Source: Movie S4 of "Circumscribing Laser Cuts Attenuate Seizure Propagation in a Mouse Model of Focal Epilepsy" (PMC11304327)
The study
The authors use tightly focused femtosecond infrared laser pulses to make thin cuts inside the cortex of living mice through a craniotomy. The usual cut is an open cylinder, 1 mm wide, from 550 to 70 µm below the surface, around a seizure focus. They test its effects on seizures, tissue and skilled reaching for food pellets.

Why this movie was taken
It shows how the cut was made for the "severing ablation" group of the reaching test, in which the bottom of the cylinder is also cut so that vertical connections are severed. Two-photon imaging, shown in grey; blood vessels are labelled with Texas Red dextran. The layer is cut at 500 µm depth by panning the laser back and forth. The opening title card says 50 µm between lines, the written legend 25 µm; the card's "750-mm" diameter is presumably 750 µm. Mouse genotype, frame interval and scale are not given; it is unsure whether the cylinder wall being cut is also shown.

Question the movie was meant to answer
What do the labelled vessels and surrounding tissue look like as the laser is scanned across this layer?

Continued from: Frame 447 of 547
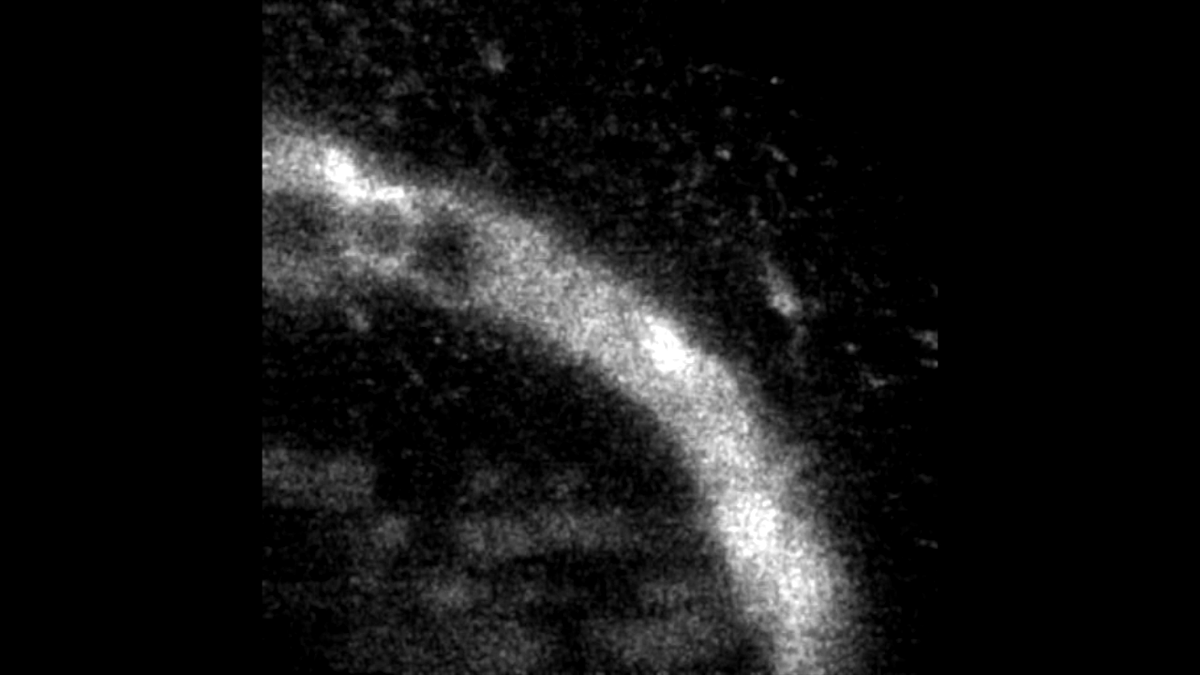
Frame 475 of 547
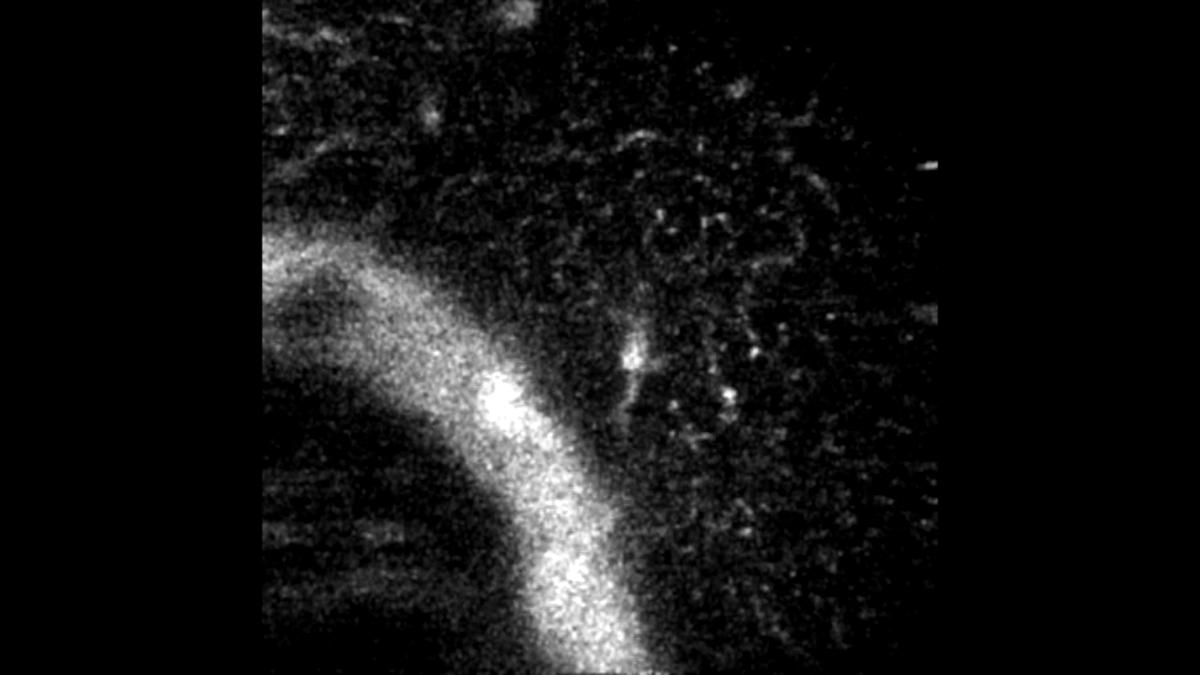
The severing front advances by two lines here. The faint patches I thought might be weak return as a beaded row, lined up with the growing dye pool where the triangular vessel stood. On the next sweep the pool gains a second band of dye one step closer to the pockets, with faint streaks in line with it beyond a dark gap. Both rows therefore probably mark laser passes, the second through tissue that had looked dark.

The dark gap beside the pool also crosses older tracks, and it was not there when these last lay in view. Something that hides or displaces dye has probably appeared, such as a bubble, clot or packed red cells; red cells from a laser-ruptured arteriole form dark patches within leaked plasma (PMC3197572). A shadow from bleeding above could look the same, and the pool's abrupt edge fits any of these.

The remaining strip keeps the small vessel near the pockets and a few faint capillary segments, so it is poorly labelled rather than empty.

The rounded pockets stay dark with bright margins, so they look stable. Outside the wall, the small branching vessel regains its shape among many capillary fragments, with no visible leakage around them.

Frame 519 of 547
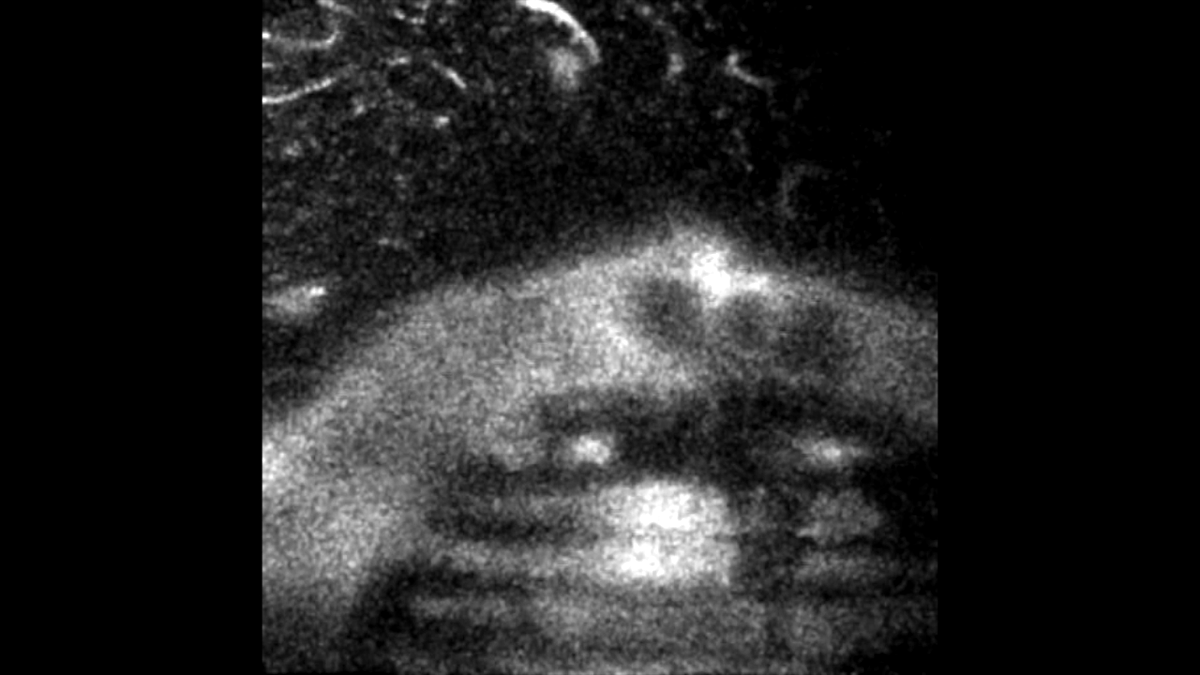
The severing cut has crossed the last strip of core in front of the pockets. Two short patches of leaked dextran appear in line, one step beyond the dye pool, in cortex that was dark when last in view; they stay at that distance as the view sweeps away and returns, so they probably mark a laser pass that opened vessels at only a few points.

One further sweep then carries the presumed line of the focus along the wall's inner rim. As it passes, the rim beneath the pockets loses about half its brightness and the ring around the middle pocket breaks, suggesting that the laser cut into the old wound and displaced dyed plasma. The rim later brightens only partly, while the pockets keep their places. This sweep leaves no bright streak, which fits a margin with few perfused vessels left. The small vessel near the pockets is no longer distinguishable, so it was probably cut or lost its dye.

The pool brightens relative to the nearby wall even when compared in similar positions of the field, so its bleeding probably continues, although its abrupt edge does not clearly move.

Outside the wall, a long curved vessel and looping capillaries still hold dye with no cut crossing them, so the damage still appears confined.

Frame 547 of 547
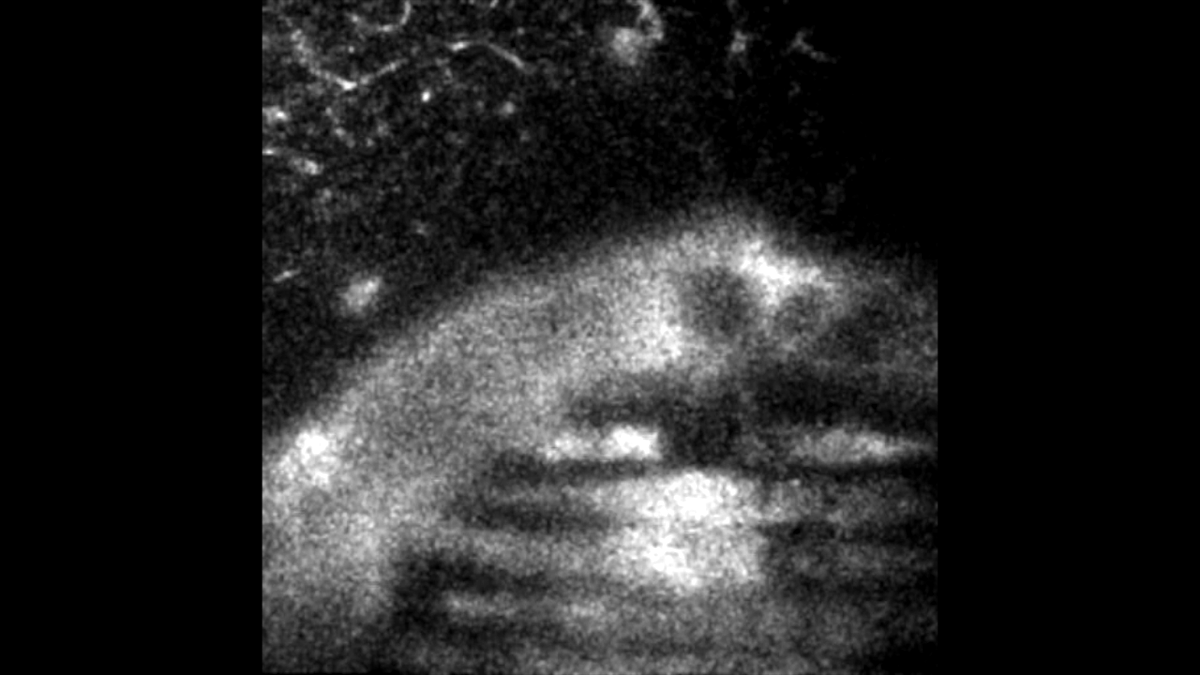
The newest severing track is filling with plasma lengthwise. The gap between its two patches nearest the capillary-rich side grows about 55% brighter, and the dark stretch in its middle about doubles, while the strip just beyond and the older wall change little. The view has stopped sweeping, and cutting in this movie goes with sweeping, so another laser pass is unlikely. Vessels opened by the last passes probably still bleed, and plasma seeps along the slit more easily than into the neuropil beside it. The dark gap beside the older pool also slowly brightens from the pool's edge, so dye is seeping in there too.

This view nearly matches the first tissue view, which shows the outcome. The triangular vessel, the small vessel inside the wall and the fine capillaries of the core have given way to parallel streaks. The wall's once-dark core is nearly as bright as its rails, so plasma has soaked most of that slit. The pockets persist, which suggests that they are closed off, perhaps by gas or clot.

Outside the wall, the same round vessels and many capillaries still carry dye without a leakage halo. Visible vascular damage therefore stays close to the cuts. The sweeps had reached the wall's inner rim, so the disc is probably complete, but the loss of vertical connections remains unseen.

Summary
Cortical neurons are wired sideways and vertically, and a dense vascular bed feeds them. Texas Red dextran marks plasma, so dye outside vessels reports broken walls. The real time between frames is unknown.

From the first tissue view (frame 99), the cortex already carried a curved, dye-soaked wound, probably the cylinder wall, around a core that still held plasma-filled vessels. To about frame 226 the view followed this ring once, as it does in the study's film of a cylinder being cut, so this may be a cutting lap. From about frame 240 it swept back and forth, stepping inward each time. Leakage appeared inside the wall by frame 286, and by frame 367 it formed parallel, beaded lines and had covered a round vessel and forked capillaries. A triangular vessel still filled at frame 433 gave way to a broad dye pool by frame 447. Further tracks followed, and the last sweep (about frames 490–505) ran along the opposite wall's inner rim. The view then came to rest while dye spread along the newest track.

Capillaries outside the wall kept their dye. The sweeps spanned the core, so the disc is probably complete, but neurites were unlabelled and severed vertical connections are inferred.

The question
The movie answers partly. As the cut advances, leaked plasma forms parallel, patchy streaks across the core (frames 367, 447 and 547), brightest where larger vessels stood, and vessels in its path become indistinguishable. Dark stretches could be bubbles, red cells, vessel-poor tissue or undyed gaps. The older curved wound stays dye-soaked, with dark pockets. Capillaries outside it keep dye without leakage halos, so visible vascular damage stays near the cuts.

The laser focus, blood flow, neurons and glia are not seen. There is no scale bar, but streak spacing matches the step between sweeps, and about 14 steps span the scanned disc. If that disc is 750 µm wide, lines are roughly 50–55 µm apart, which favours the title card's 50 µm over the legend's 25 µm.

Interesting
1. With the view at rest (frames 526–547), the newest track's gaps gained dye while nearby tissue changed little. Plasma may seep along the slit more easily than into neuropil; continued bleeding from cut vessels probably feeds it. Confidence is moderate. Cut one line, stop the laser and image dye spread at fixed position.

2. The core's capillary signal was uneven before severing was visible (frame 229). The cylinder cut may have reduced perfusion in part of the core, but shading or a pre-existing difference could explain it. Confidence is low. Compare vessel maps and red-cell speeds before and after the wall cut, with a depth-independent tissue label.

3. Dark pockets in the wall stayed at nearly the same places from frame 99 to 547, though they changed shape, while the dark core of the slit beside them filled with dye. They may be bubbles, clot or packed red cells; short-lived cavitation alone fits poorly. Confidence is high that they persist but low on their contents. Image them for hours with platelet and fibrin labels and reflectance, then check histology.

